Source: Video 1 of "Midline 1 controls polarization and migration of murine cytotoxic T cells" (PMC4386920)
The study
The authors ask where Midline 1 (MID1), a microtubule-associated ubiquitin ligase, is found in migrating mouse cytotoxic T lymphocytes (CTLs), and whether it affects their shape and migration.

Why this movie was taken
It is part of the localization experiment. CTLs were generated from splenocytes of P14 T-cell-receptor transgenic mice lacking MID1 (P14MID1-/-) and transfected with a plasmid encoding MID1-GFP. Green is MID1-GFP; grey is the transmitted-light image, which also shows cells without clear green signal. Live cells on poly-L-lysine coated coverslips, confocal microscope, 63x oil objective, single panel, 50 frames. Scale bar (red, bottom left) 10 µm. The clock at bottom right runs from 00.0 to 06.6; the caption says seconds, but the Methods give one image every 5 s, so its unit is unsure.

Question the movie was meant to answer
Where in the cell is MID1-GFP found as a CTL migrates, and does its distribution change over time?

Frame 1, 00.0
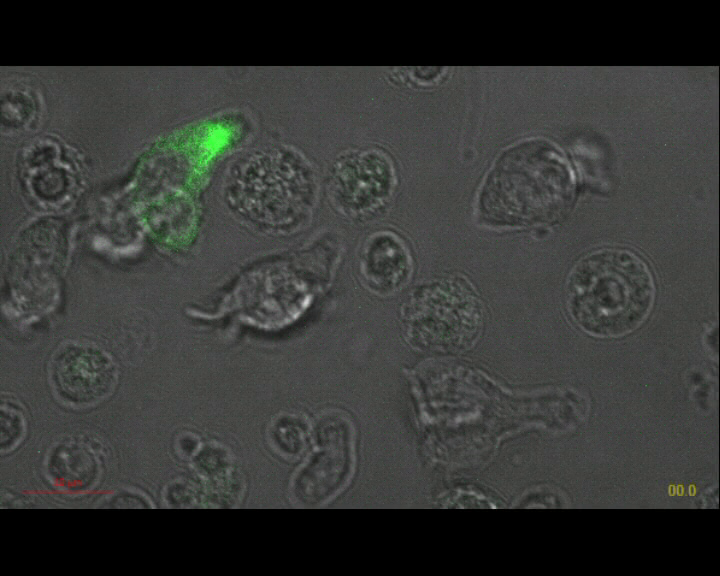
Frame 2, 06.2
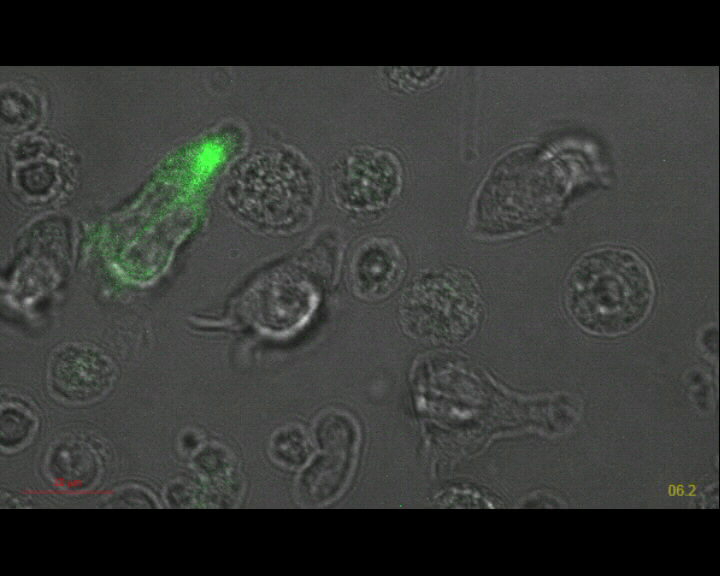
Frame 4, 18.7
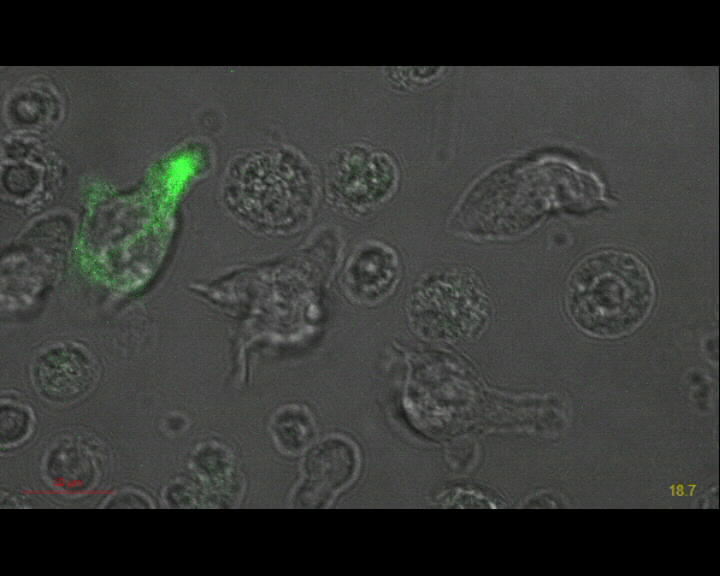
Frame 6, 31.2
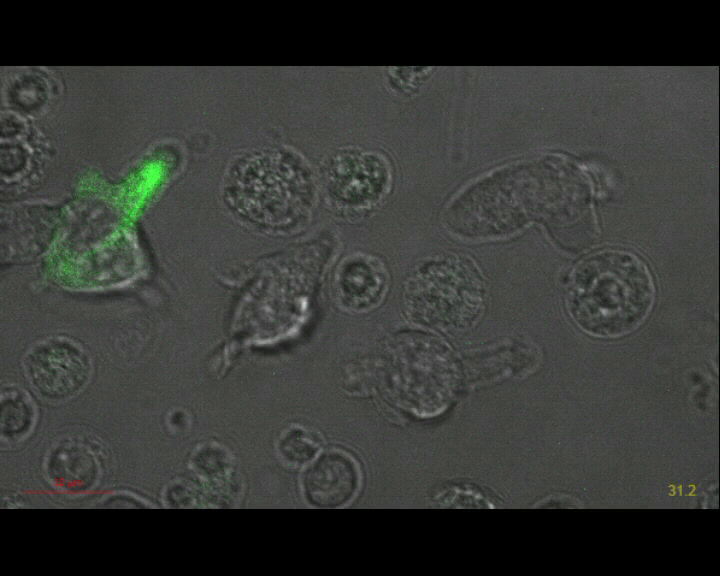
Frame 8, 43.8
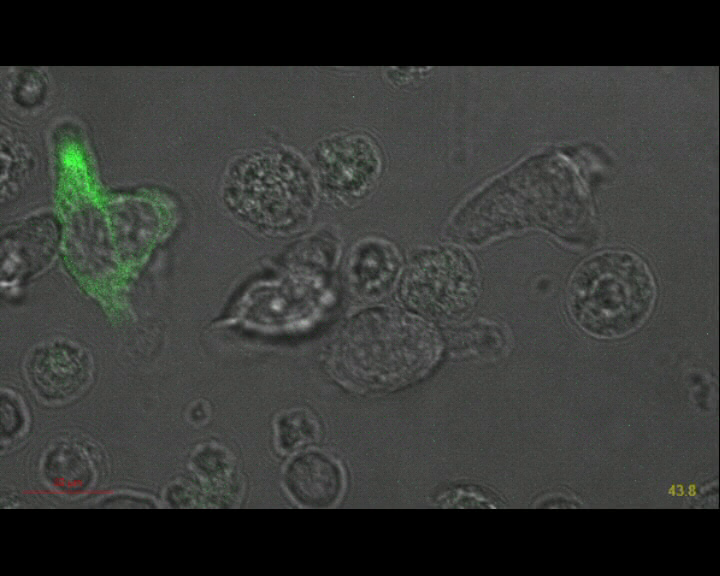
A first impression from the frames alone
One MID1-GFP-rich uropod survives a U-turn and several replaced fronts. Seen: the cell travels one way for about a minute, loses its front (frames 12-13), makes and abandons further fronts (frames 16-27), and leaves in roughly the opposite direction by frame 31. The dense patch stays in the same tapered end whenever it is visible and never appears at a leading edge. Established: the centrosome usually sits behind the nucleus in crawling T cells. Inference: the rear, not the front, carries polarity memory, and the cell reverses by swinging its front around the rear. MID1 may help hold the rear or may only mark the microtubule centre.

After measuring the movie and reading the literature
T cell turns around keeping the same rear
One crawling killer T cell turned back by swinging its body and front around a lasting tail rich in the protein MID1, and one neighbouring cell without visible MID1 also kept a single tail through a turn.

Not testable here: whether the patch is the centrosome, whether free GFP would look the same, and whether MID1 or the rear causes the turn. No such markers, controls or perturbations exist in the two movies.

What is seen: a cytotoxic T cell crawls with a lamella in front and a tapered tail, the uropod, behind. In 2 of 2 MID1-GFP cells the MID1-rich tail is kept while the front is replaced; one of them nearly reverses. In that cell the patch-to-body line rotates from about -131 degrees (frames 1-4) through -70 and -43 to about -5 (30-33) without flipping, while travel changes from leftward to rightward. The patch exceeds five times the median cell signal in 29 of 50 frames. Drift, repeats and bleaching do not explain this.

Several measurements narrow the claim. Travel agrees with the axis in 32 of 50 frames and opposes it in 13, partly because the green outline fails when the body rises out of focus; hand marks still give sideways or slightly backward travel in frames 19-21. The apparent loss of front at frames 12-13 is largely that focus change. In frames 38-39, with the tail out of focus, the brightest remaining green is at the front side. Clear front replacement is limited to frames 23-30, when a side lamella grows beside a still patch and the body swings into it. Video 2 shows a smaller front change of about 100 degrees with a weaker patch.

The interpretation goes further than this. The rear is kept, but that it directs the turn is untested, and a review says the microtubule centre follows the turning front. The rear touches a neighbour during the turn, so tethering may contribute. One unlabelled neighbour, with green at background, keeps one uropod while its front swings over 90 degrees. This single cell argues against a need for detectable MID1; its MID1 level is unknown. A second neighbour was hidden too often to count.

The paper reports uropod localization, not turning; Figure 1 appears to start after the reversal. The nearest known result is the neutrophil U-turn with kept polarity, with a microtubule-dependent stable uropod in T cells. This is one clear example of known behaviour. The best follow-up is a blinded uropod count in sorted GFP-negative MID1-deficient cells, against the paper's statement that ezrin-stained ones formed none.

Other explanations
1. MID1 itself stabilises the rear: about 8%. For: the paper reports no uropods in ezrin-stained MID1-/- CTLs. Against: cell B only (n=1), whose MID1 status was not tested.
2. Towing by, or pivoting on, a neighbour: about 25% as contributor, about 8% as sole cause. For: cell C's projection reaches the cell at frame 12 and its rear touches C in about 17-31; in Video 2 a neighbour's tail touches the GFP cell before it shifts upward. Against: a lamella grows in 23-28, then the cell crawls off at about 20 um/min.
3. Patch due to thickness, display or focus: about 10%. For: its strength falls below 3x in 9 frames, several with the tail visibly out of focus, and no free-GFP control. Against: fibres and nuclear exclusion; cell and patch brightness recover.
4. A hidden pole flip in frames 13-22: below 3%. The patch is visible throughout and moves continuously.

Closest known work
Nearest: PMC8595366 (passages read). States that polarized neutrophils often steer the original front in a U-turn instead of repolarizing; rears of strongly polarized HL60 cells are refractory. Same: rear kept in a reversal. Differs: there the original front steers, here a side lamella takes over; different cell; no MID1.
PMC2808253 (passages read): T-cell MTOC and most microtubules in the uropod; nocodazole gives no stable uropod 'which could dictate the axis of migration' and frequent turning. No MID1.
PMC7900162 (review, passages read): array in the uropod kept during locomotion; MTOC follows the turning leading edge. Speaks against the rear as leader.
PMC9179490 (passages read): Dictyostelium centrosome shifts between front and rear of the nucleus in turns; differs.
PMC2276041: T-cell MTOC just ahead of the uropod. PMC10845203: Mid1 in effector T-cell motility; searched passages say nothing on uropods or turning.
Left as new: the same behaviour seen with MID1-GFP in one CTL reversal, plus one unlabelled uropod-bearing cell.

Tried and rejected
Drift (at most 4 px), repeated frames and bleaching rejected. Automatic axis rejected for frames 14-22 (mask is mostly patch) and 38-40 (tail out of focus, brightest spot elsewhere); hand marks replace it in 13-22 only, single observer, unblinded. Hidden pole flip rejected. Cell C dropped as evidence after frame-by-frame viewing. Two dark lobes in the cell (two nuclei or one lobed nucleus) noted, not pursued. Nine literature searches: none returned a MID1 paper on turning.

